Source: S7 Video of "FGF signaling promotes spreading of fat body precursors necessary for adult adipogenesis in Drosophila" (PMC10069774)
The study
The authors use live imaging of pupae, genetic labelling and knockdown to ask how the adult fat body (adipose tissue) forms during metamorphosis and what it does in the adult.

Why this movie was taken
It follows fat body precursors in the living pupa late in metamorphosis, as part of describing their development into mature adipocytes. No knockdown or drug is indicated. OK6-GAL4, active in these precursors, drives both markers: nls-GFP (green) labels nuclei and mCD8-RFP (magenta, written CD8-RFP on the opening card) labels plasma membranes. Single merged panel. Confocal stacks of 16 sections, 1.2 µm apart, were taken every 5 min with a 40x objective at 23 °C; whether the frames are maximum intensity or other projections is not stated for this movie. The printed clock is read as hours:minutes after puparium formation; the last frame reads 82:25. Adults eclose at about 96 h. Scale bar on the opening card 10 µm.

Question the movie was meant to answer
What happens to the precursors, their membranes and their nuclei over this period?

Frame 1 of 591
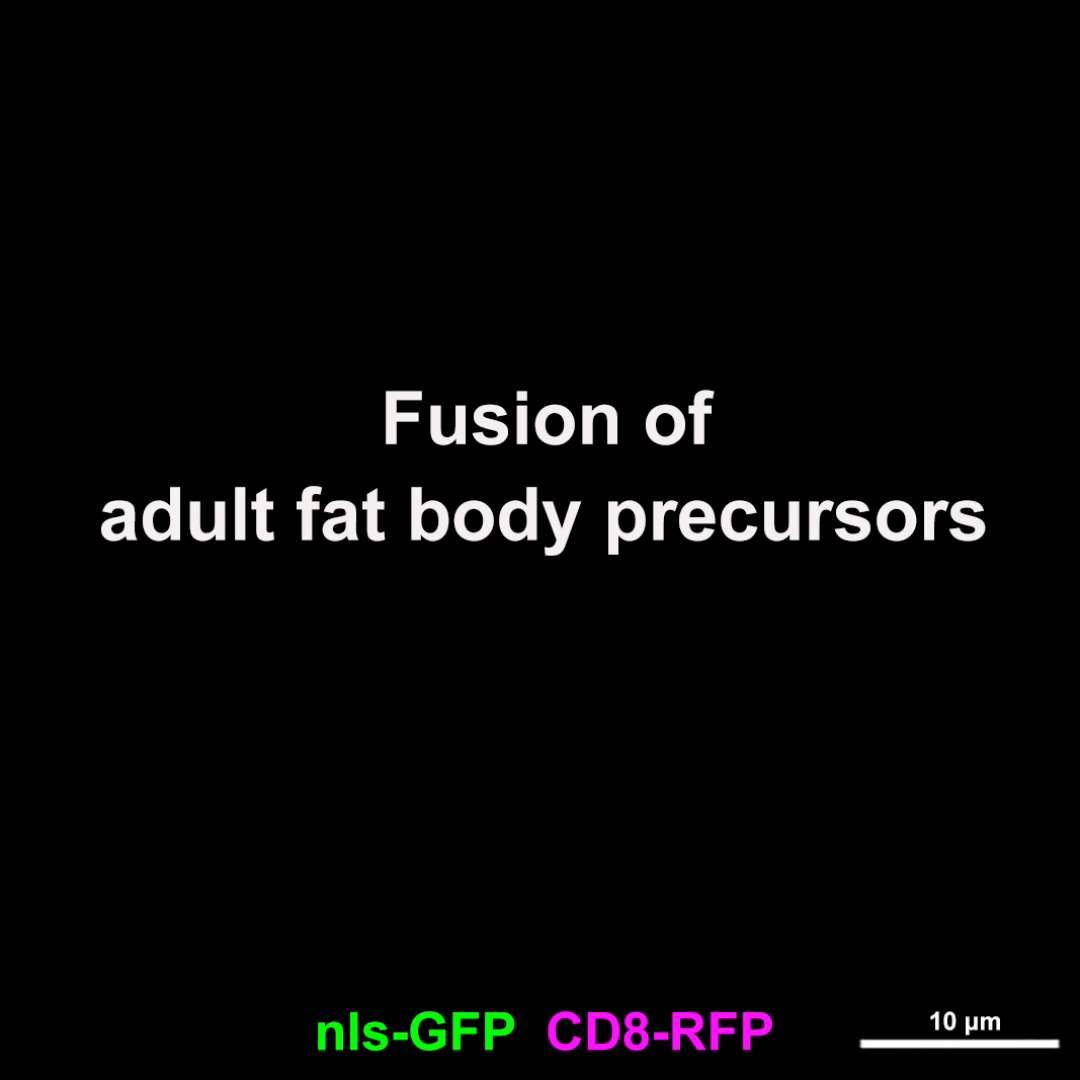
The adult fat body is the fly's adipose tissue, storing lipid and glycogen and, like liver, secreting proteins into the hemolymph. The larval fat body dissociates during metamorphosis and its cells feed the pupa and young adult before dying, so a separate precursor population has to build the adult tissue. In this late pupa the precursors are presumably approaching the end of that process, when cells settle into a sheet, enlarge and begin filling with lipid droplets.

OK6-GAL4 drives both reporters in these cells: mCD8-RFP marks the plasma membranes that separate neighbours, and nls-GFP lets nuclei be counted within each outline. The opening card names the process as fusion of precursors, but shows no cells, so their starting state is still unknown.

Fusion would require two membranes to merge, open a pore and widen it, leaving previously separate nuclei in one shared cytoplasm. The best evidence would be a boundary between two nuclei disappearing while both nuclei persist. Two nuclei in one cell would not be enough, because mitosis without cytokinesis gives the same result. A boundary that merely fades could also have tilted or left the imaged depth.

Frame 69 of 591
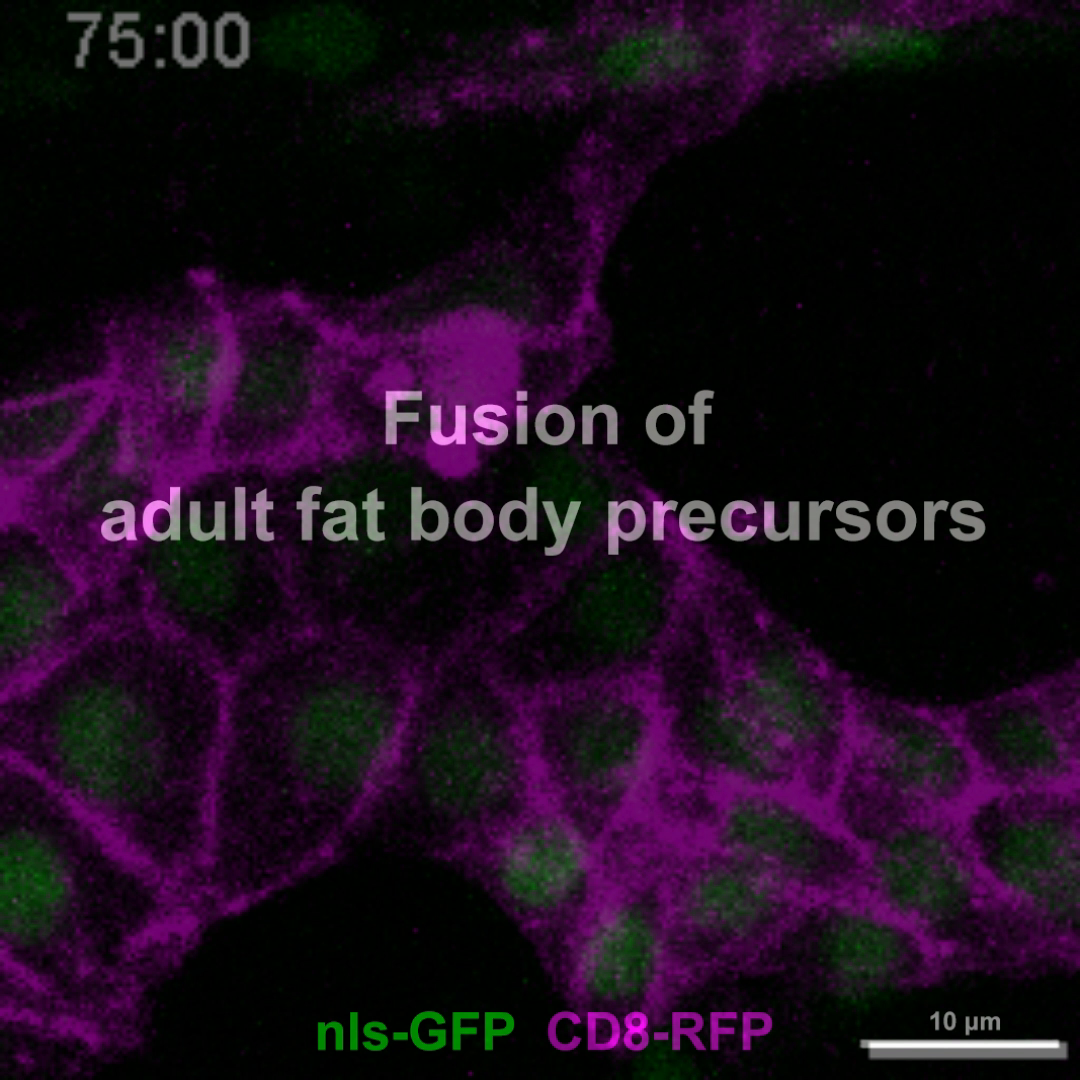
By 75 h the precursors have already assembled into a continuous sheet of tightly apposed cells, so migration and attachment are largely behind them here. mCD8-RFP outlines most cells as closed polygons, usually around a single nls-GFP nucleus, which gives the mostly mononucleate baseline that fusion would have to change. Cells on one side of the sheet are broad, about 10 µm across, while those on the other are smaller and crowded, so they are probably not all equally spread or mature.

Two nuclei lie close together in the crowded region with no clear membrane between them. They could already share a cytoplasm, but overlapping cells or an oblique boundary would look the same.

The sheet borders large unlabelled spaces, perhaps filled by hemolymph or remnant larval fat cells. A compact, strongly mCD8-RFP-positive body on the sheet could be a rounded or dying cell, or engulfed membrane. The title is still fading out, so marker brightness cannot be compared yet, and no fusion has been shown.

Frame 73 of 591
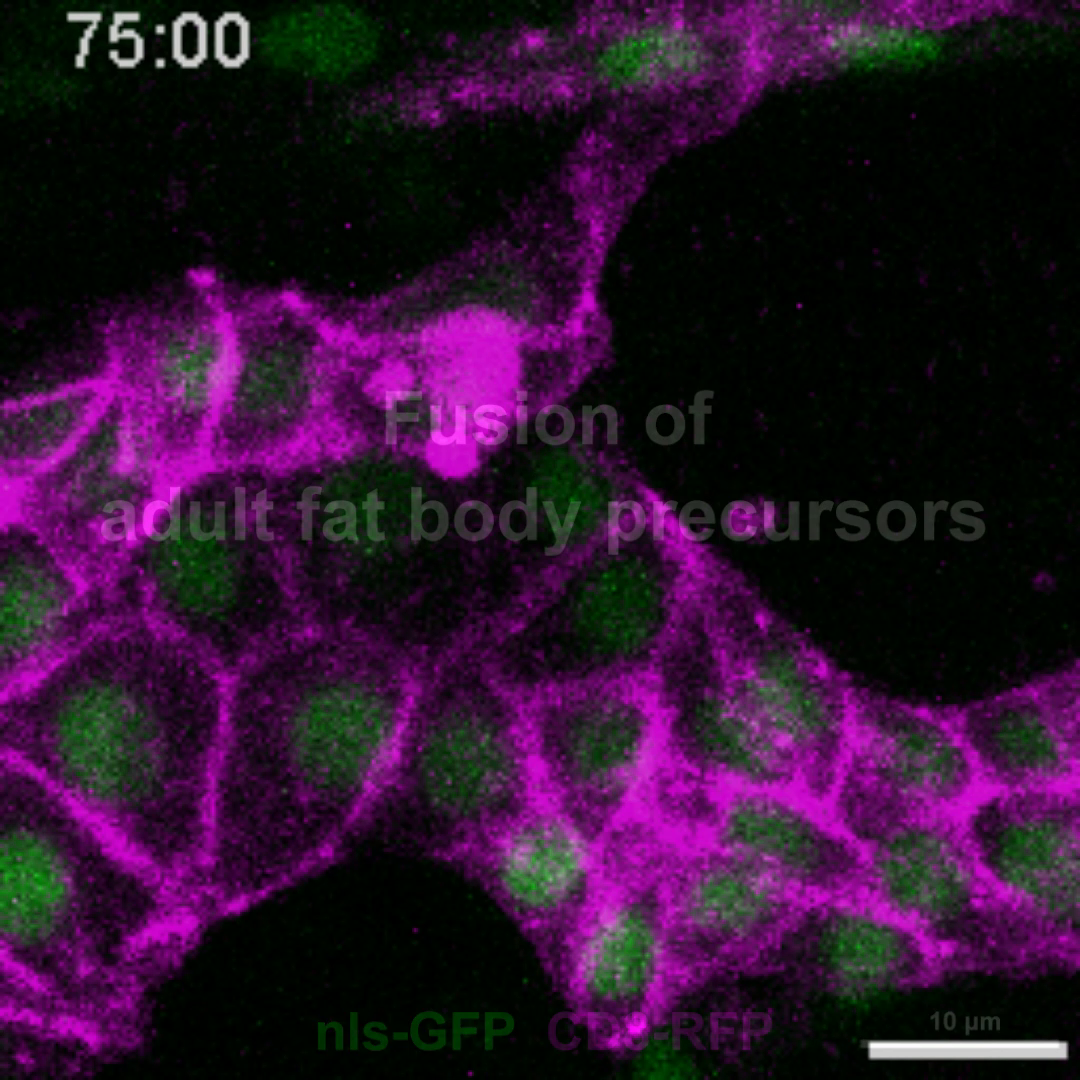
The precursors have not changed, because the clock still reads 75:00 and every nucleus and boundary holds its place. The apparent rise in both markers is the title dissolving, not stronger OK6-GAL4 expression.

The clearer view does sharpen the baseline. In the crowded region, speckled mCD8-RFP lies over the close pair of nuclei, which suggests membrane seen face-on or internal membrane and makes overlapping cells at least as likely as a shared cytoplasm. A better place to watch is the broad, weakly outlined area beneath the compact mCD8-RFP-rich body. Two nuclei there have no distinct membrane between them, while a faint boundary still separates one of them from a third. These cells could have fused already, but a boundary tilted or outside the imaged depth would look the same.

The compact body shows no clear nls-GFP nucleus, which fits debris or a dying cell better than a healthy precursor.

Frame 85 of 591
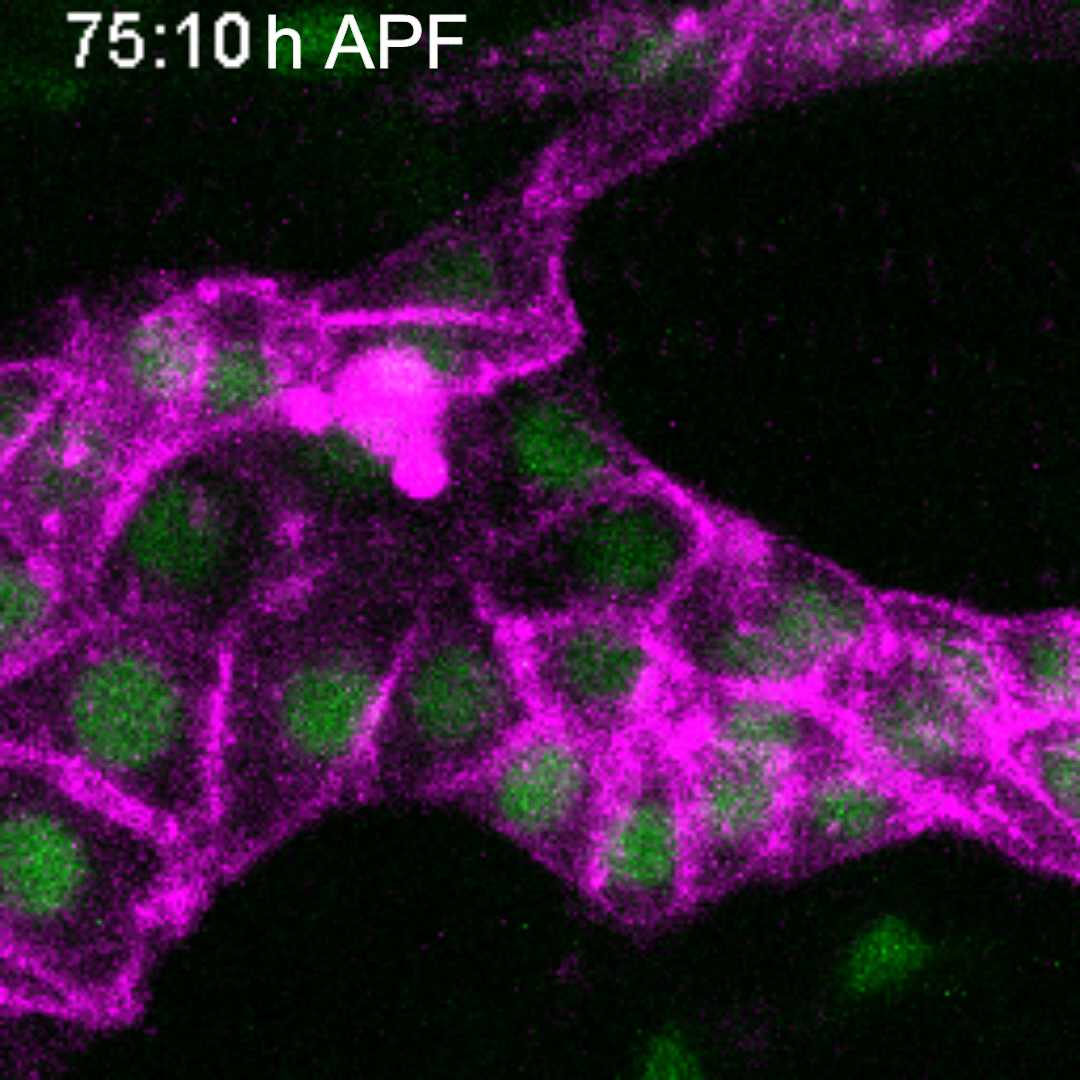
The precursor sheet is bending as the pupa's tissue moves, and several walls between the broad cells slip partly out of view while their nuclei remain. At 75:00 the middle cell above the concave lower margin was closed off by mCD8-RFP on both flanks and across its top. By 75:10 the top boundary is largely gone and the flanking membranes survive as strips with free ends, with a nls-GFP nucleus still on each side. The diagonal boundary beneath the compact body loses its inner part, but still runs as a distinct line between the two nuclei beside the free margin.

Pores widening between apposed membranes could leave such remnants, so fusion cannot be excluded. Tilt is the likelier cause, because several walls weaken together while the crowded arm swings upward and new nuclei appear beyond its edge. Only a gap that persists after the sheet settles would favour fusion.

No nucleus visibly divides, so mitosis does not explain this change. The compact body slides past nearby nuclei and changes shape, suggesting it is only loosely held.

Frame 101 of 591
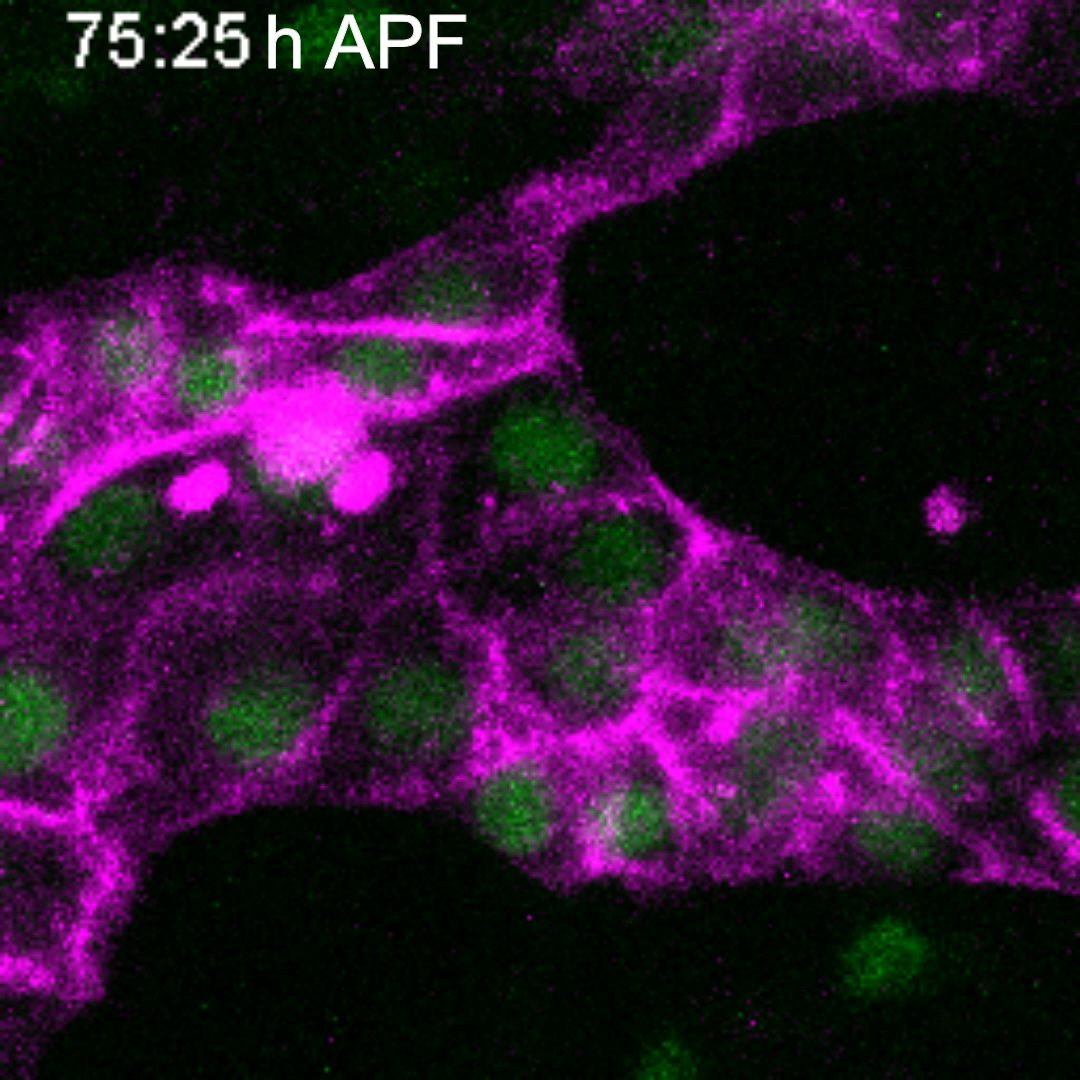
The broad precursors still stand as separate cells in the row above the concave margin: the middle cell has a faint mCD8-RFP boundary arching over its nucleus by 75:20, and its flanking walls extend toward that arch. A membrane opened by fusion should not close again within minutes, so walls that come and go here are probably tilting through the imaged depth.

The tissue is being stretched: nuclei of the broad cells draw away from the crowded end and from one another, while the far nuclei stay nearly in place. Body movement, hemolymph flow or pulling by neighbours could do this. A pointed extension on the crowded margin also appears and flattens again, so these cell edges remain flexible. Boundaries among the crowded cells have blurred, but this alone does not show fusion.

The compact body separates from its satellites, as fragments of a dying cell might, or as pieces of membrane held inside an unlabelled phagocyte. A small mCD8-RFP-positive body rests on the free margin at 75:15, and a similar one floats in the cavity by 75:20, probably a shed bleb or debris.

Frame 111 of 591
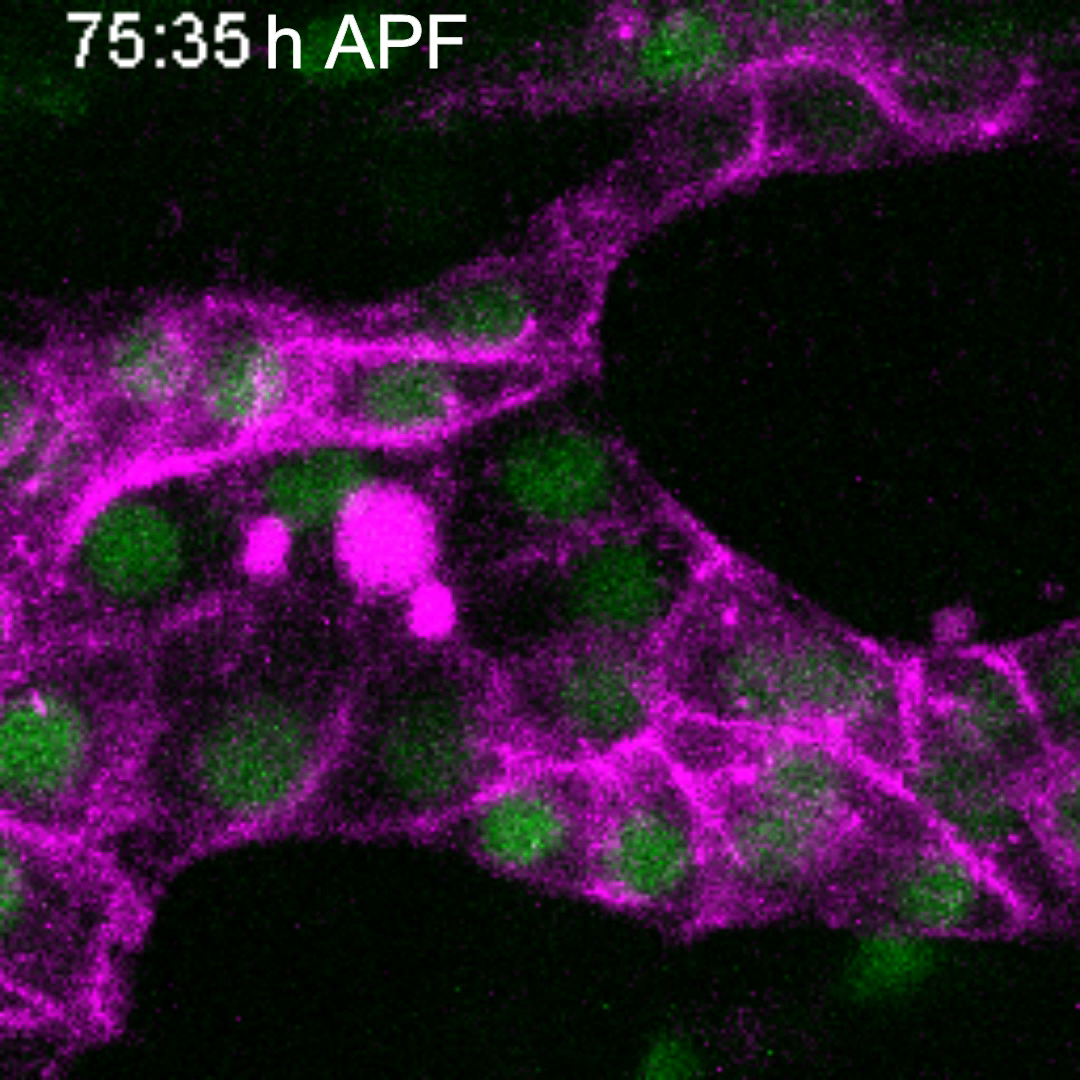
The broad precursors again lose visible walls: the faint arch over the middle cell breaks up, and the strip separating the area around the compact body from the nuclei beside the cavity is no longer distinct. Fusion could do this, but the arch has already faded and returned once, so tilting remains the safer reading. The lower part of the wall between the two nuclei along the concave margin persists. Among the crowded cells, mCD8-RFP boundaries sharpen into clear polygons, so their earlier blurring was not fusion.

The compact body and its satellites move away from the strong membrane, farther than the surrounding tissue shifts, and uncover a nls-GFP nucleus that had been partly hidden. This nucleus and the one beside it have no visible wall between them, making them a new pair to follow. The bodies could be engulfed cargo in that cytoplasm or debris lying over it.

The small floating body settles back on the free margin, so it is probably drifting debris or a loose cell.

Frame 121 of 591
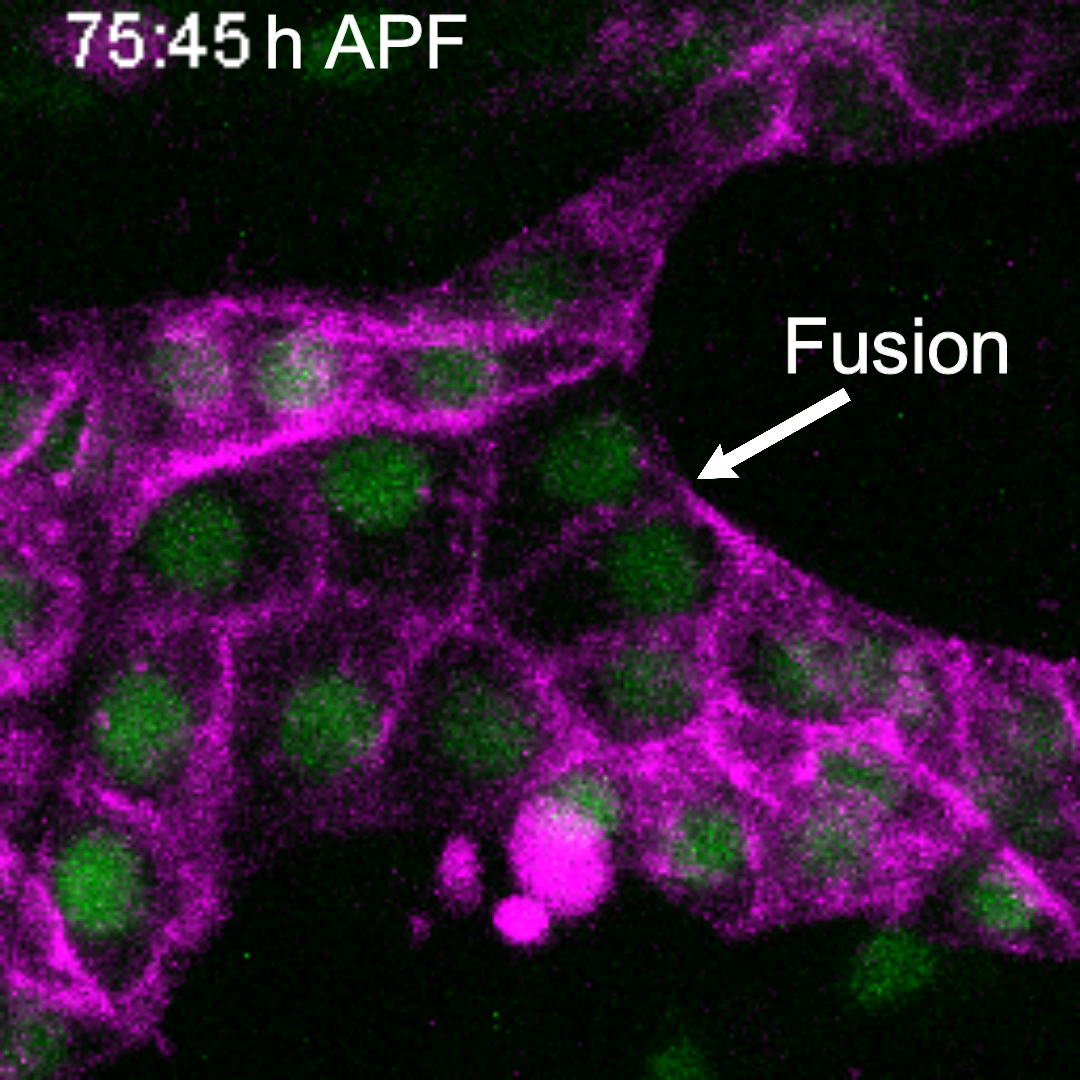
The authors now mark a fusion site on the free margin, where two broad precursors, each with its own nls-GFP nucleus, lie side by side. At 75:40 a continuous mCD8-RFP wall still runs from the margin between them. By 75:45 it is fainter and patchier between the nuclei, although its inner stretch remains. This could be a membrane beginning to open, but fusion is not yet shown, because nearby walls have faded and returned as the tissue shifts.

Those other walls return again: the arch over the middle cell closes, and a boundary separates the nucleus uncovered at 75:35 from its neighbour, so that pair was not fused.

The compact body and its satellites cross several restored boundaries, pass over nuclei and reach the opposite cavity within ten minutes, without deforming the walls, so they travel over the sheet and are not cargo inside a precursor. They move about 2 µm per minute. Hemolymph could carry debris that fast, but crawling pupal hemocytes are similar, at 2.5–3.5 µm per minute near wounds (PMC6113741). The bodies may therefore be mCD8-RFP-labelled membrane inside an unlabelled macrophage.

